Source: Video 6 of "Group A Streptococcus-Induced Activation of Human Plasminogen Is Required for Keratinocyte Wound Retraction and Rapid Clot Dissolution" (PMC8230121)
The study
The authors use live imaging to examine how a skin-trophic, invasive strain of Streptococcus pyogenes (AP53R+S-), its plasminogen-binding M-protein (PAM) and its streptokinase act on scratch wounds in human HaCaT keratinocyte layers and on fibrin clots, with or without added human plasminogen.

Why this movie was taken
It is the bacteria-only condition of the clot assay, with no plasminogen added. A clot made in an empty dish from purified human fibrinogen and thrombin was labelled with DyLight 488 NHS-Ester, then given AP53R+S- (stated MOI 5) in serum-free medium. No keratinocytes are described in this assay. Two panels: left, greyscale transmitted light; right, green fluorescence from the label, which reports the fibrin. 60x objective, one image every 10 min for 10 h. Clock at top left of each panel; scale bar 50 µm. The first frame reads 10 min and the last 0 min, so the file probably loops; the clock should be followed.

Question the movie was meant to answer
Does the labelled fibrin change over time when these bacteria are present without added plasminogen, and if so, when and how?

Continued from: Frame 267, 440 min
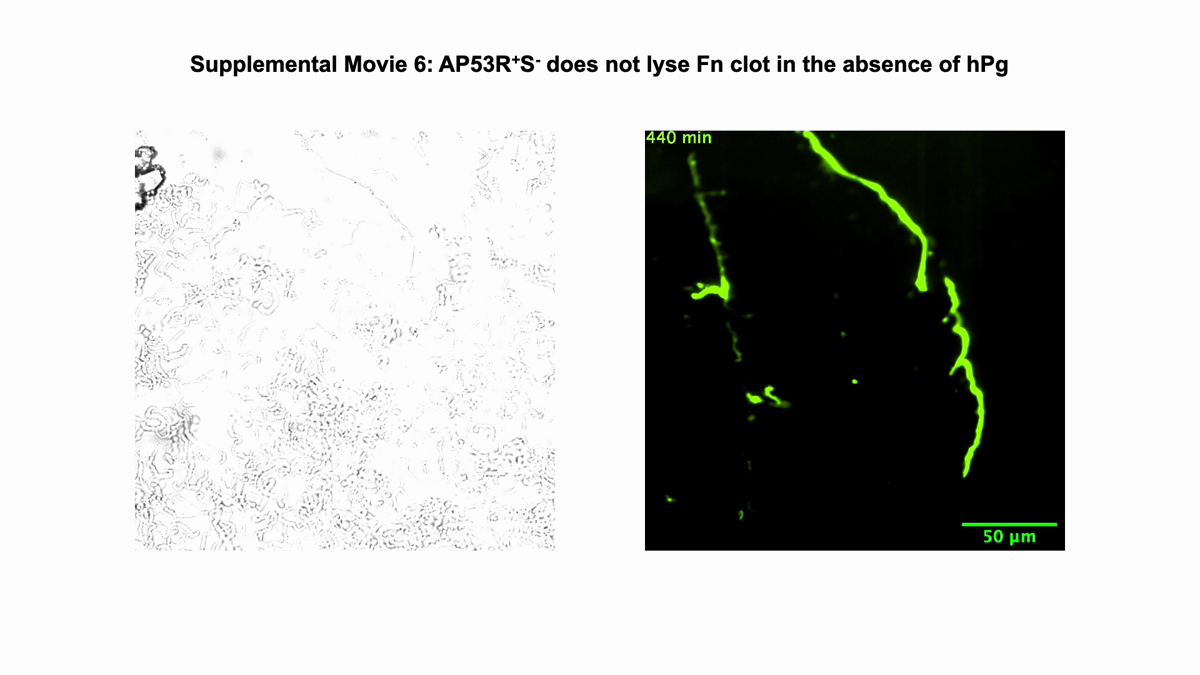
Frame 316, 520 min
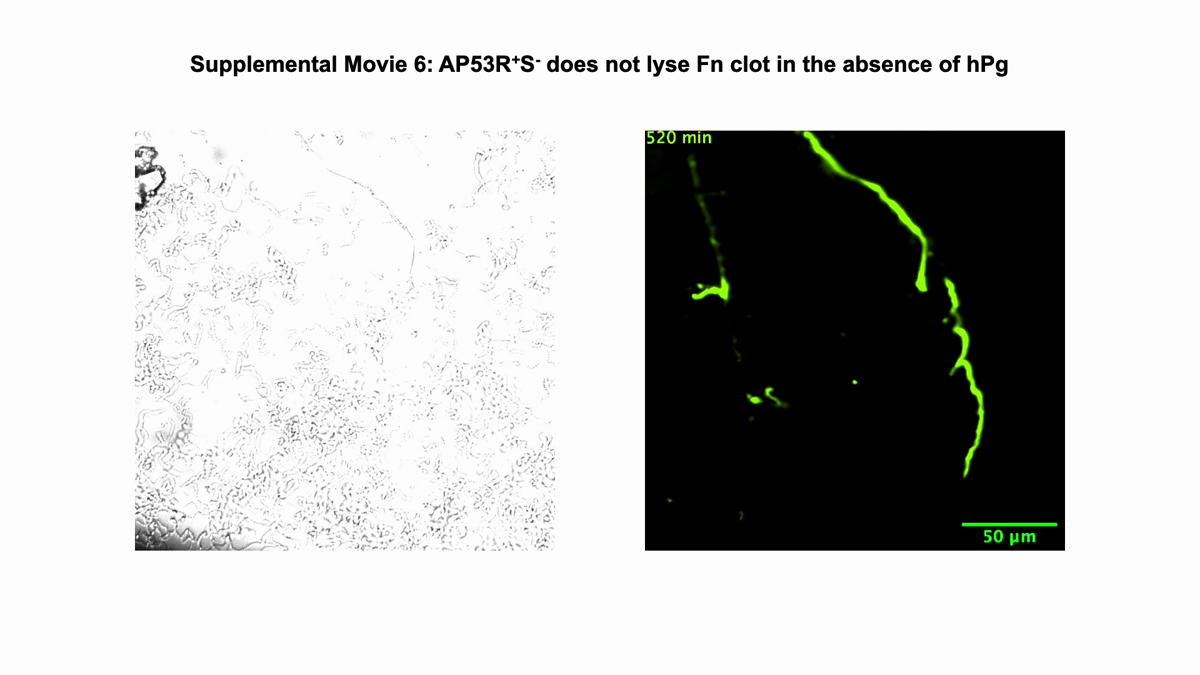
The streptococci are packing into a more settled, multilayered population, yet the fibrin still stands after more than eight hours. Between successive images about half of the chain outline in the lower mat stayed in place at 440 min, and about 85% does by 520 min, so crowding and entangled chains probably now limit drift. The mat's area grows only slightly, so its rise is slowing. The whorled clump at the left blurs at its edge, suggesting it rises out of focus. From 500 min a broad dark shadow spreads over the lower left corner, perhaps a thick aggregate. The cluster between the cables loosens from about 450 min but stays in place; the group beside the original gap partly disperses.

The fibrin label falls more quickly again. The thick cable's bright profile narrows by about a quarter, nearly all of the thinner cable above its upper tuft becomes faint, and the neck below the gap drops to about a third of full brightness. The lower tuft and isolated specks dim in the same period, which favours bleaching or dye loss. Both cables keep their course, and the upper thick cable remains a continuous line in transmitted light, evidence independent of dye. Slow loss of thin fibrin remains possible, but plasmin-like lysis is not evident.

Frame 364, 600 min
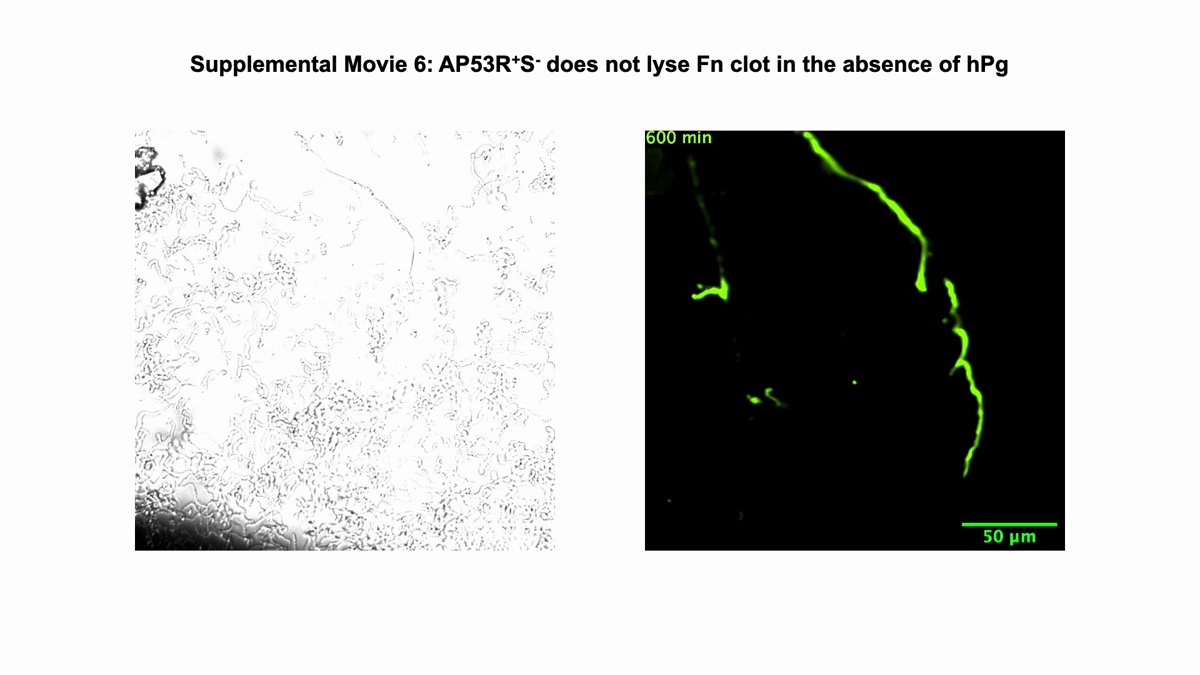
The streptococci end the ten hours as a settled, crowded population that still has not visibly cut the fibrin. More than 90% of the lower mat's chain outline stays in place between the last images, and the small cluster between the cables persists. The mat thickens little, so growth may be slowing, perhaps from spent medium or lactic acid. The shadow at the lower left spreads steadily, with chains still visible through it: a growing mass above focus is possible, but so is a non-bacterial optical obstruction.

The thick cable keeps its course, and its label narrows only slightly in this interval. The upper tuft's outer arm stays bright although streptococci have occupied it for most of the movie, and the upper thick cable remains continuous in transmitted light. Thinner fibrin fares worse. The lower tuft is reduced to two small labelled pieces, the thinner cable's lower end no longer shows in the label, and the neck below the original gap falls to about a quarter of full brightness, a faint bridge. These fade gradually in place, so bleaching fits, although slow surface loss remains possible. Bacterial factors and any carried-over plasminogen thus produced no evident lysis of thick fibrin. Showing that plasminogen is the missing component requires the plasminogen-added condition.

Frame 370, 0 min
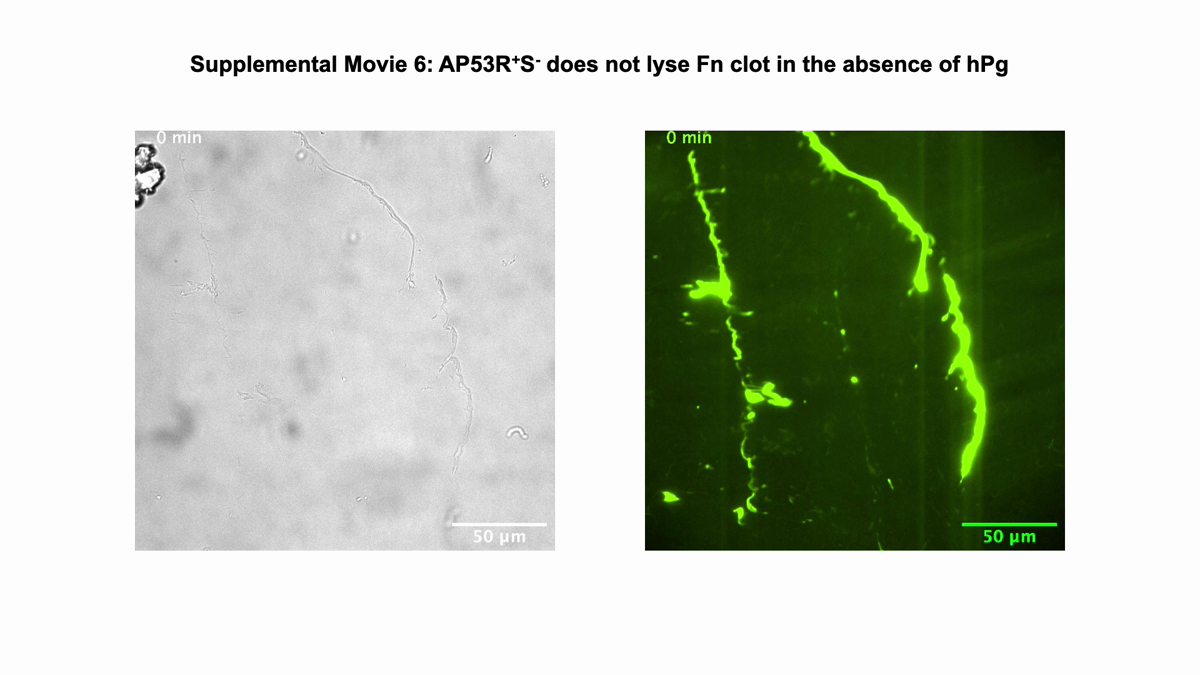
The fibrin has not re-formed and the streptococci have not vanished: the movie has looped to its starting state, which allows a direct start-to-end comparison. Only a few chains are in focus at 0 min, against a crowded mat at 600 min, so growth plus settling built a large population. The thick cable's gap is already there at 0 min, confirming that bacteria did not cut it during the movie.

The label loss over ten hours is large. The thick cable's bright profile narrows from about 8 to 9 µm to about 3 µm, its neck below the gap fades from full brightness to a faint bridge, the lower tuft shrinks to fragments, and the finest strands vanish. In transmitted light at 0 min the cable is much thinner than its label, so glare probably widened it, and dimming alone would narrow it without digestion. Background and isolated specks fade too. The upper cable persists in transmitted light, arguing against wholesale lysis, but slow erosion of thin fibrin remains possible.

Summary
Thrombin converts fibrinogen into fibrin fibres, which plasmin normally cuts. In other work, PAM holds human plasminogen on the AP53 surface and streptokinase activates it (PMC7948469). Streptokinase is not itself a protease, so without plasminogen the bacteria should lack their main route to fibrin lysis.

At 0–10 min a few streptococcal chains share the field with two fibrin cables, the thicker one already broken. By 80–120 min many more chains arrive, and most touch the cables only briefly. Two sites hold chains for hours: the thinner cable's upper tuft from 10 min and a side-branch tip on the lower thick cable from 80 min. From about 280 to 440 min chains fill the lower field through growth and probably settling; the rise then slows, and by 520–600 min the mat is nearly still. The cables keep their course throughout, but the label declines: the thick cable's bright profile narrows to about a third, a thin neck below the gap becomes a faint bridge, and the finest strands disappear.

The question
The labelled fibrin changes by gradual loss of signal and not by evident lysis. The loss comes in phases: a fall by 20–30 min, a plateau to 130 min, a fall from 140 to about 260 min, near-stability to about 380 min, then a further fall to 600 min. Background, isolated specks and cables fall in the same phases, and the first fall precedes most bacterial contact, which favours bleaching, dye loss or imaging changes. Two fibrin-clot movies from the same study are useful comparisons. With plasminogen added, the same strain's labelled fibrin, thick bundles included, thins by 120 min, breaks up by 130 min and is gone by 140 min. With a streptokinase-deficient strain, labelled fibrin persists for 10 h, and its signal also falls in the first 20 min. Here, thick fibrin survives ten hours and the upper cable stays continuous in transmitted light. The movie thus answers clearly that there is no rapid, plasmin-like lysis, and the comparison supports plasminogen as the missing component, although clot density differs between the fields. Later work from related AP53 assays also reports no fibrinolysis without plasminogen (PMC11792473). Slow erosion of thin fibrin cannot be excluded without a bacteria-free clot imaged identically.

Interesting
1. Most streptococci touch fibrin and leave, as along the lower thick cable between 100 and 110 min, yet a few stay on tufts and branch tips for hours. The fibrin arm under the oldest resident chain is still bright at 600 min, a good test that contact alone does not digest it. Plasminogen may normally bridge PAM to fibrin, since a PAM of this type (M53) does not bind fibrinogen specifically; M-related proteins, which do (PMC11917135), or simple entanglement might explain the residents. These causes are guesses. Measure dwell times with active-site-inhibited plasmin(ogen), with and without PAM or M-related protein.

2. The streptococci form a crowded mat that covers the lower field but leaves the upper thick cable nearly bare. The resident tuft chain lengthens from about 7 to 11 µm between 10 and 100 min, direct evidence of growth in serum-free medium. The mat's area rises several-fold from 280 to 440 min and little afterwards; settling contributes an unknown share. Labelled bacteria, three-dimensional imaging and colony counts (after breaking up chains) would separate these.

3. The finest fibrin and the thick cable's narrow neck lose their signal while thick fibrin persists. Thin fibres carry less dye and would also be eroded through first, so bleaching and slow proteolysis look alike. I favour bleaching or dye loss, with moderate confidence, though the plateaus show that steady bleaching is not the whole account. Test with a bacteria-free clot, reduced illumination, end-point restaining, assays for released fibrin fragments, and a plasmin inhibitor such as aprotinin.

